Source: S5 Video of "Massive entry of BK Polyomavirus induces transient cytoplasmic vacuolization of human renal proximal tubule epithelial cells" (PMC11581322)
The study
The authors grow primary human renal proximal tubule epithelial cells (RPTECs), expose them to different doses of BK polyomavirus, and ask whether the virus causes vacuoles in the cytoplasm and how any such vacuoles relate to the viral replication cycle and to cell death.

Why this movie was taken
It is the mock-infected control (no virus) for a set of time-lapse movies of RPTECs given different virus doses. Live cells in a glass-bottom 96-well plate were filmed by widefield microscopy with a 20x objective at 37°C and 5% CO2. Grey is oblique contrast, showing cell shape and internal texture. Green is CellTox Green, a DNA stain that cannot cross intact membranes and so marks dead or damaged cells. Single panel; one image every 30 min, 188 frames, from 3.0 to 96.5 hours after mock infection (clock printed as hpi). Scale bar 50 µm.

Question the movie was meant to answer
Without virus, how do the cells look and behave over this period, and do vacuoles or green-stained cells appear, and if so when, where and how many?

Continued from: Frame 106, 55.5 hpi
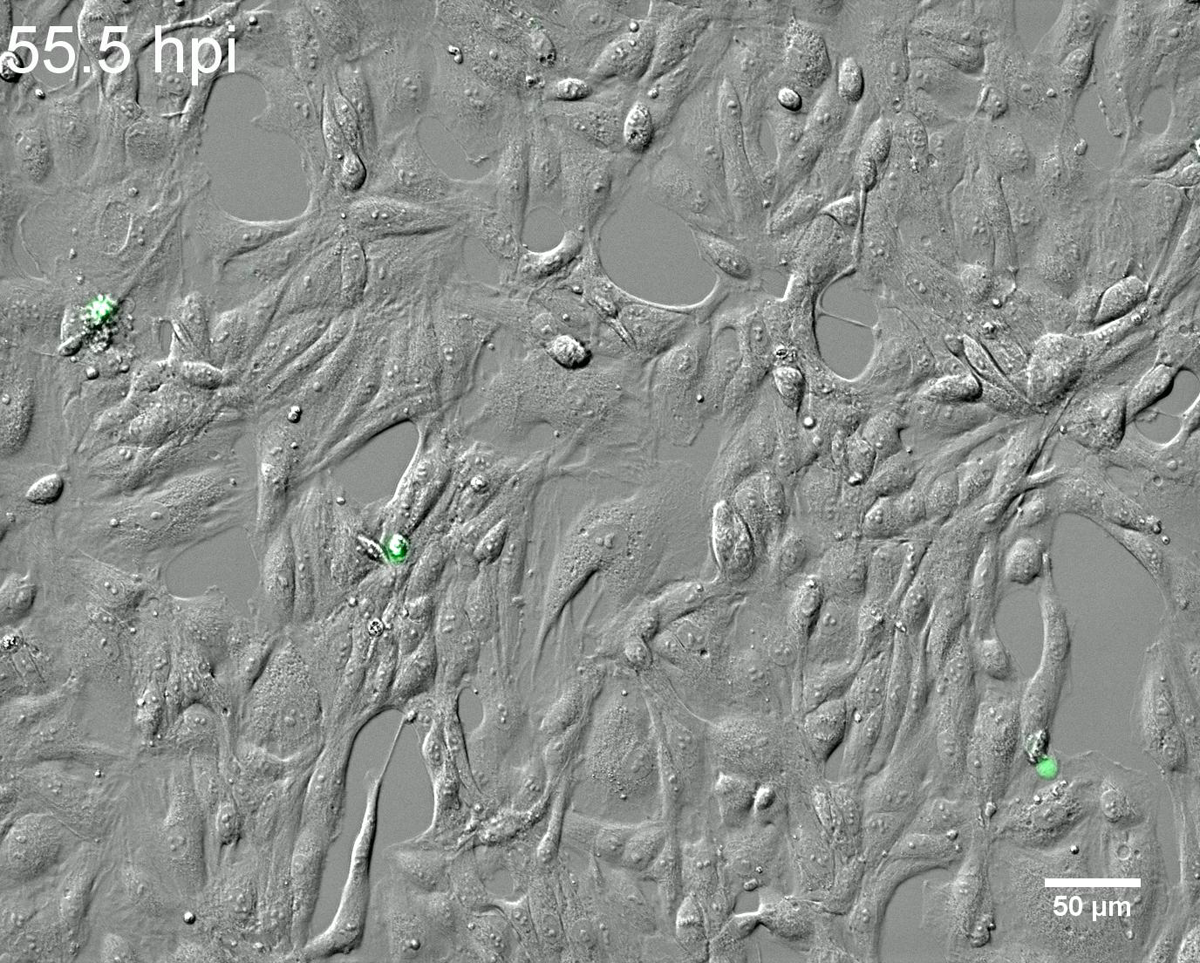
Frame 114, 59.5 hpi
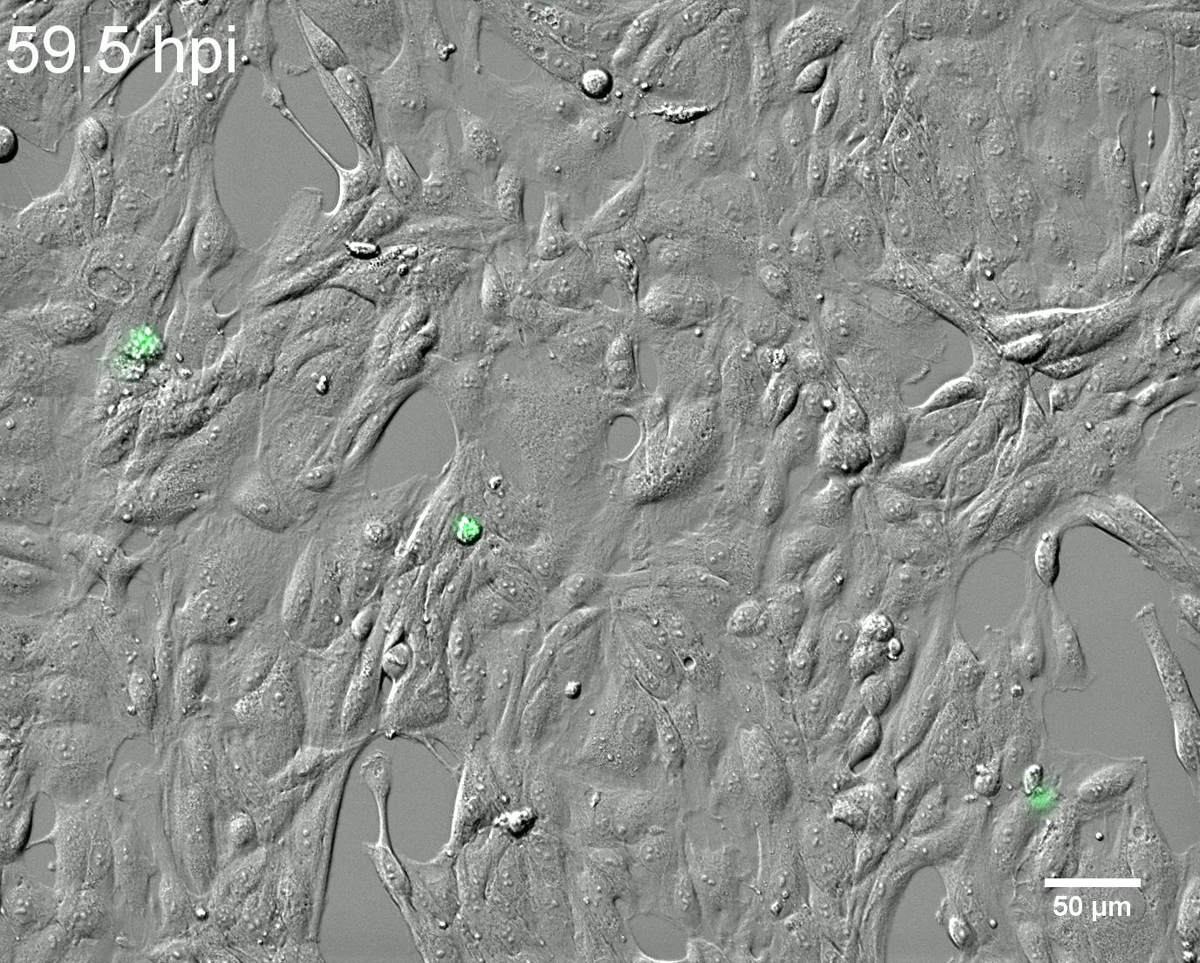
The virus-free sheet still tears and heals within hours, now mostly in favour of closure. Right of centre, an opening spanned by stretched cells at 57.5 h loses its strands by 58 h, yet thin, flat cell margins cover most of it by 59 h, too fast for division, so crawling and spreading must do the work. The upper-left and right openings persist. A round cell at 56 h and another now carry a central stripe, probably a metaphase plate.

Two refractile, blebbed clusters, right and left of centre, have persisted since about 57 h without CellTox Green, probably early apoptosis given the earlier delays. The three older stained remnants persist, the lower-right one now diffuse as its DNA probably disperses. The stained body at the upper right edge is the cluster that stained at about 48 h: the moving sheet carried it out of view around 53.5 h, back in at 56 h and out again by 59 h, so it is not a further death.

A flat central cell contains many small vesicles, and another below it still holds the single roughly 7 µm vacuole first seen about 41 h; both exclude dye. Vacuolation remains sporadic.

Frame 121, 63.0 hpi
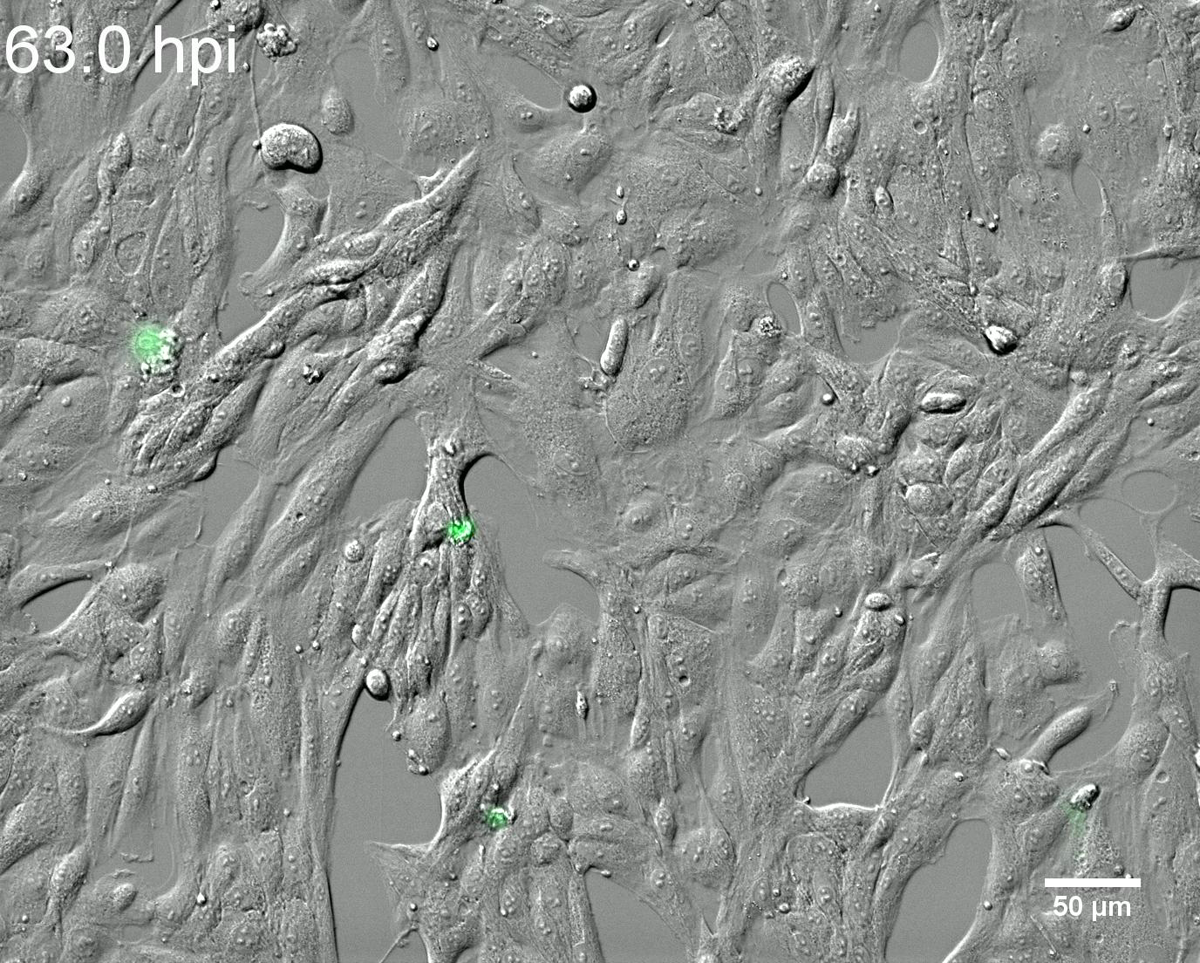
The virus-free cells are contracting into dense, parallel bundles, and the stress moves the tears elsewhere. The upper-left opening shrinks as its neighbours pull into a tight cord, and the right-hand openings are partly re-covered, while new gaps open beside the central corpse and lower right by 62 to 63 h. Division continues: one round, dye-excluding pair appears near the centre at 60.5 h and flattens by 61 h, as expected of daughters respreading.

A fifth local death is now ordered: the blebbed cluster left of centre, unstained since about 57 h, takes up CellTox Green by 60.5 h, again fitting apoptosis then membrane failure. Its right-hand counterpart stays unstained; its fate is unclear. Staining at the left and lower-right remnants becomes more diffuse, probably as DNA disperses.

The vesicle-rich central cell draws up into an oval by 60.5 h and apparently respreads by 62 h, still excluding dye, so its vesicles do not foretell immediate death. Larger vacuoles remain rare. A large bean-shaped cell, suddenly rounded at upper left by 63 h, may be entering mitosis or losing adhesion.

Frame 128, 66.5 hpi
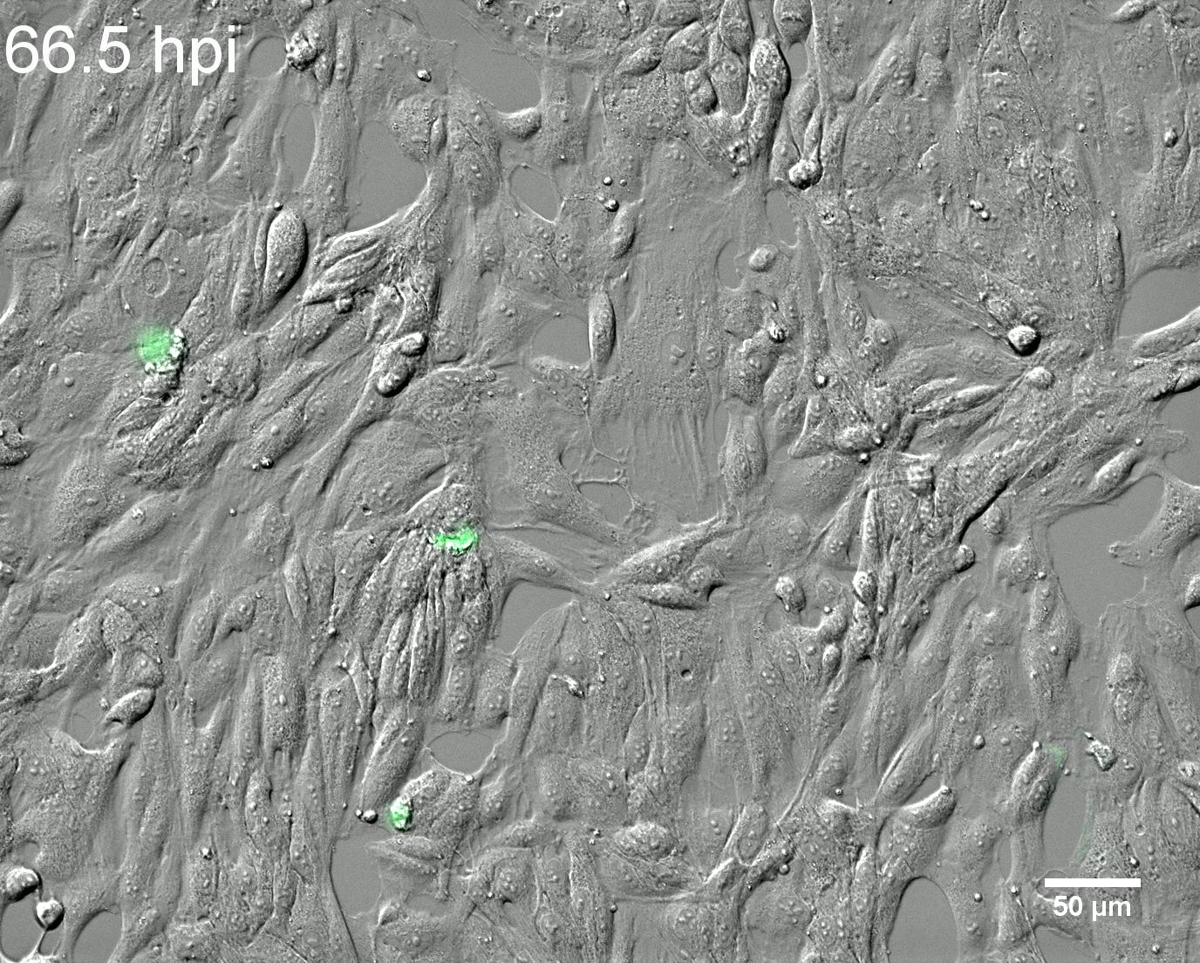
The virus-free cells now close most of the interior gaps by spreading. The gap left of the central corpse is covered by 65 h and the one to its right is mostly bridged by 66.5 h. At the right edge, by contrast, an opening widens to about 90 µm by 64.5 h and then shrinks by more than half by 66.5 h, and new gaps form at upper left, so contraction still shifts the tears. Right of centre, a broad, thin area carries fine parallel striations, probably stress fibres or tension folds.

The bean-shaped cell rounds up at 63.5 h, turns lobed by 65 h, then flattens into an elongated oval, excluding dye throughout. It regained adhesion, although no division is clearly resolved. A small round cell near the top likewise respreads by 66.5 h, so rounding alone does not predict death.

No new site stains. The central corpse is drawn out across its bundle and the lower one travels about 50 µm, probably carried by moving neighbours. The right-hand refractile body remains unstained. A roughly 18 µm ring above the left remnant could be a vacuole or thin hole; widespread vacuolation remains absent.

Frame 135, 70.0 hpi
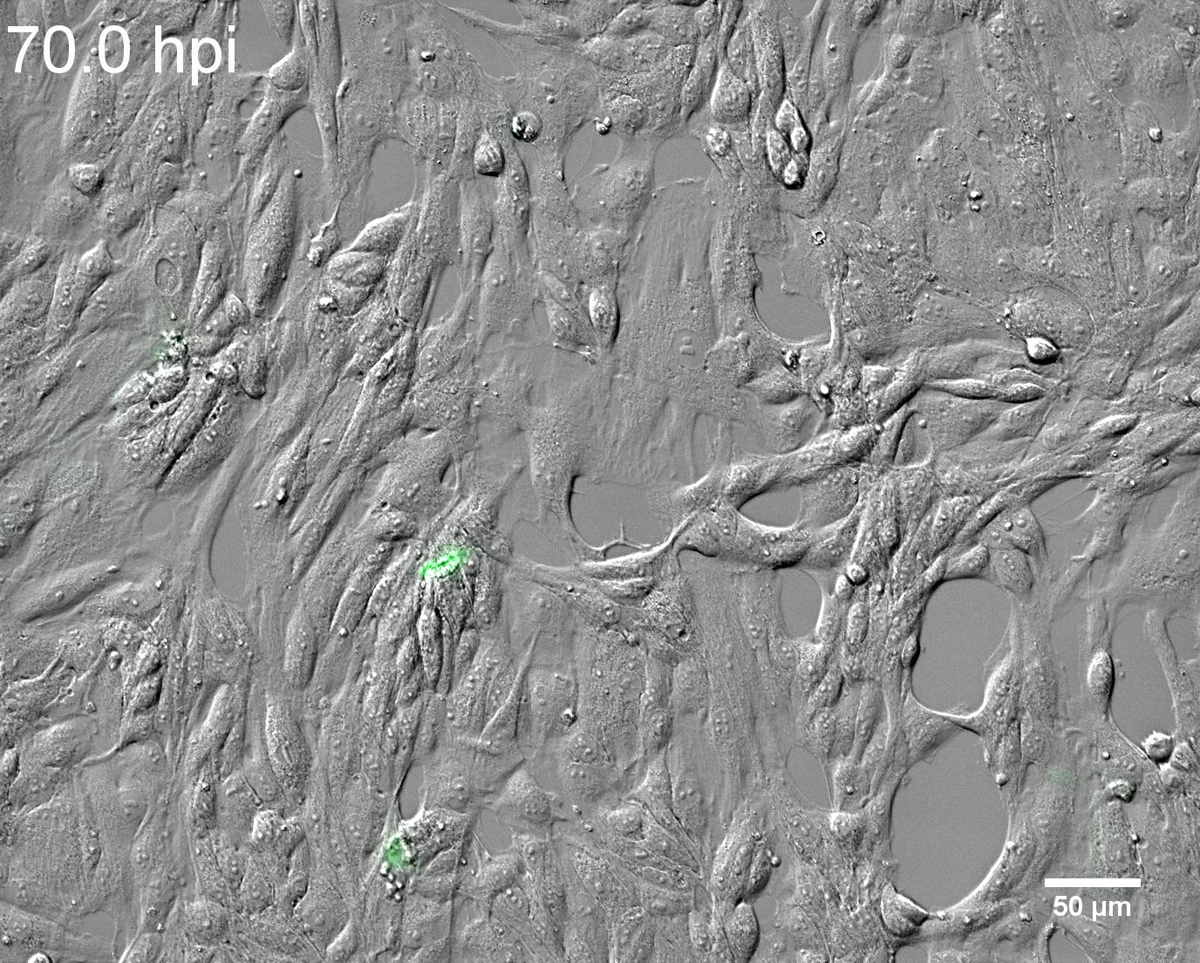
The virus-free sheet fails again under its own contraction. Below the right-hand cord, a small gap opens at 67.5 h and is about 50 µm across by 68 h, with a second beneath it by 69 h. The upper one then changes little, while the lower one keeps widening, from about 2,100 to 3,200 µm² by 70 h. Cells that covered this area are drawn into the cord or stretched into a bridge between the holes, probably because actomyosin tension exceeded adhesion: the sudden opening looks like recoil, and the slower widening like continued retraction. Meanwhile a broad, flat cell covers the older opening at upper right, although another opens lower down near the edge.

The rupture produces no new CellTox Green site, so retracting cells detach without detectable membrane damage. The left remnant loses its diffuse signal abruptly between 67.5 and 68 h, leaving specks, probably as its DNA disperses or is degraded; the central corpse stays bright. The right-hand refractile body still excludes dye.

The ring above the left remnant persists as a smaller, sharper oval, either vacuole or hole. Widespread vacuolation remains absent.

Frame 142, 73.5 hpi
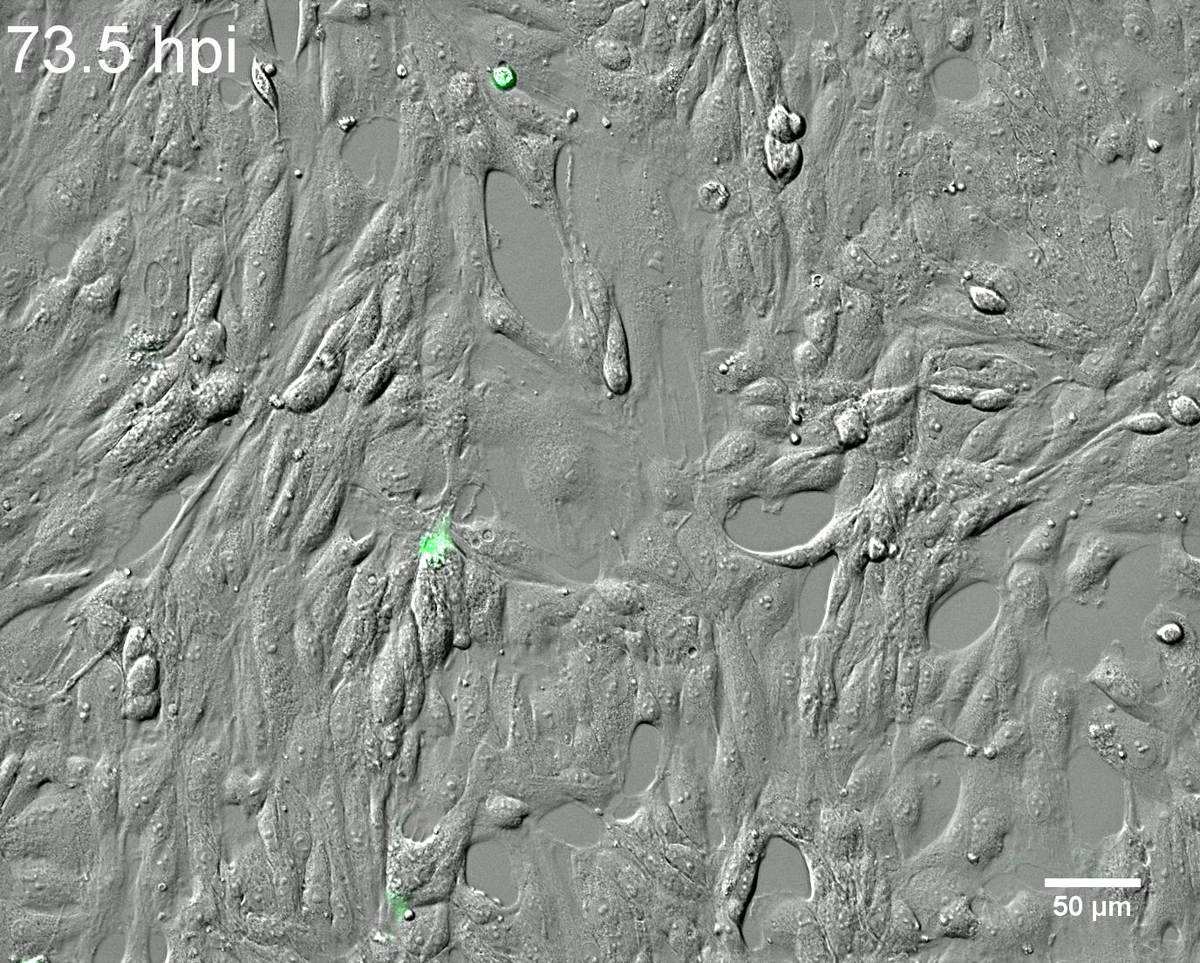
The virus-free sheet repairs its right-hand rupture by spreading. Thin cell margins cover most of the lower of the two large holes by 72 h and narrow the upper one, while the gap right of the central corpse is also covered. This is too fast for division to explain. Tension then opens a tear elsewhere: the thin area near the top centre splits between 71 and 72 h, reaches about 100 µm in length at 72.5 h, and is already narrowing again by 73.5 h, with smaller gaps near the lower edge.

A sixth local death can be ordered. A compact, refractile body near the top excludes CellTox Green at 70 h, stains by 70.5 h, then brightens, as expected of late membrane failure in a dying cell. Another stained body appears at the lower-left edge by 72.5 h. The lower remnant is drawn out and dims, probably as its DNA disperses. The older right-hand refractile body still excludes dye.

The left oval persists, and nearby cells hold a few small round vesicles, but widespread vacuolation remains absent.

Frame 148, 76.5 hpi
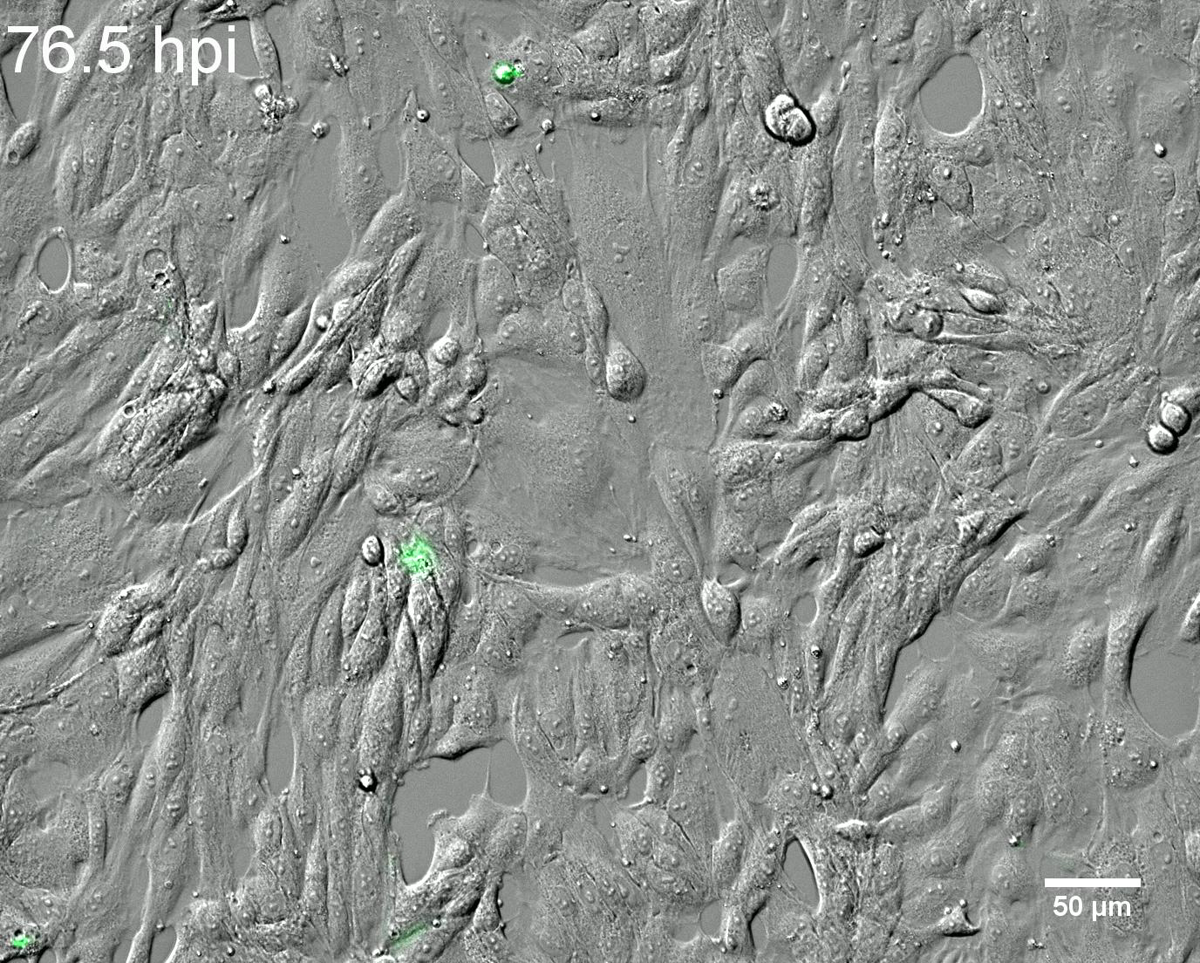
The virus-free cells re-cover old tears by spreading, while contraction opens new ones elsewhere. Cell margins seal the top-centre tear by 75 h, and the remaining right-hand rupture becomes mostly cell-covered. Tension then opens a gap about 70 µm long at upper left between 75 and 75.5 h and tears the lower-centre sheet: a slit beside the bundle widens between 75.5 and 76 h as cells retract on thin strands, and by 76.5 h a cell is respreading into the gap. A dye-excluding pair of round cells appears at lower right at 74 h and flattens by 74.5 h, probably daughters, though brief retraction is possible.

No clear new CellTox Green death appears, and the established remnants persist. A narrow refractile cell at upper left fragments between 76 and 76.5 h without staining, probably early apoptosis. At upper right, several small cells draw together into one compact, lobed, dye-excluding clump by 75.5 h.

A few cells right of centre contain strings of round vesicles or engulfed fragments, and below the centre one unstained cell still holds the single 7 µm vacuole first seen about 41 h. A new clear oval at far left, nearly 30 µm long, is probably a hole; widespread vacuolation remains absent.

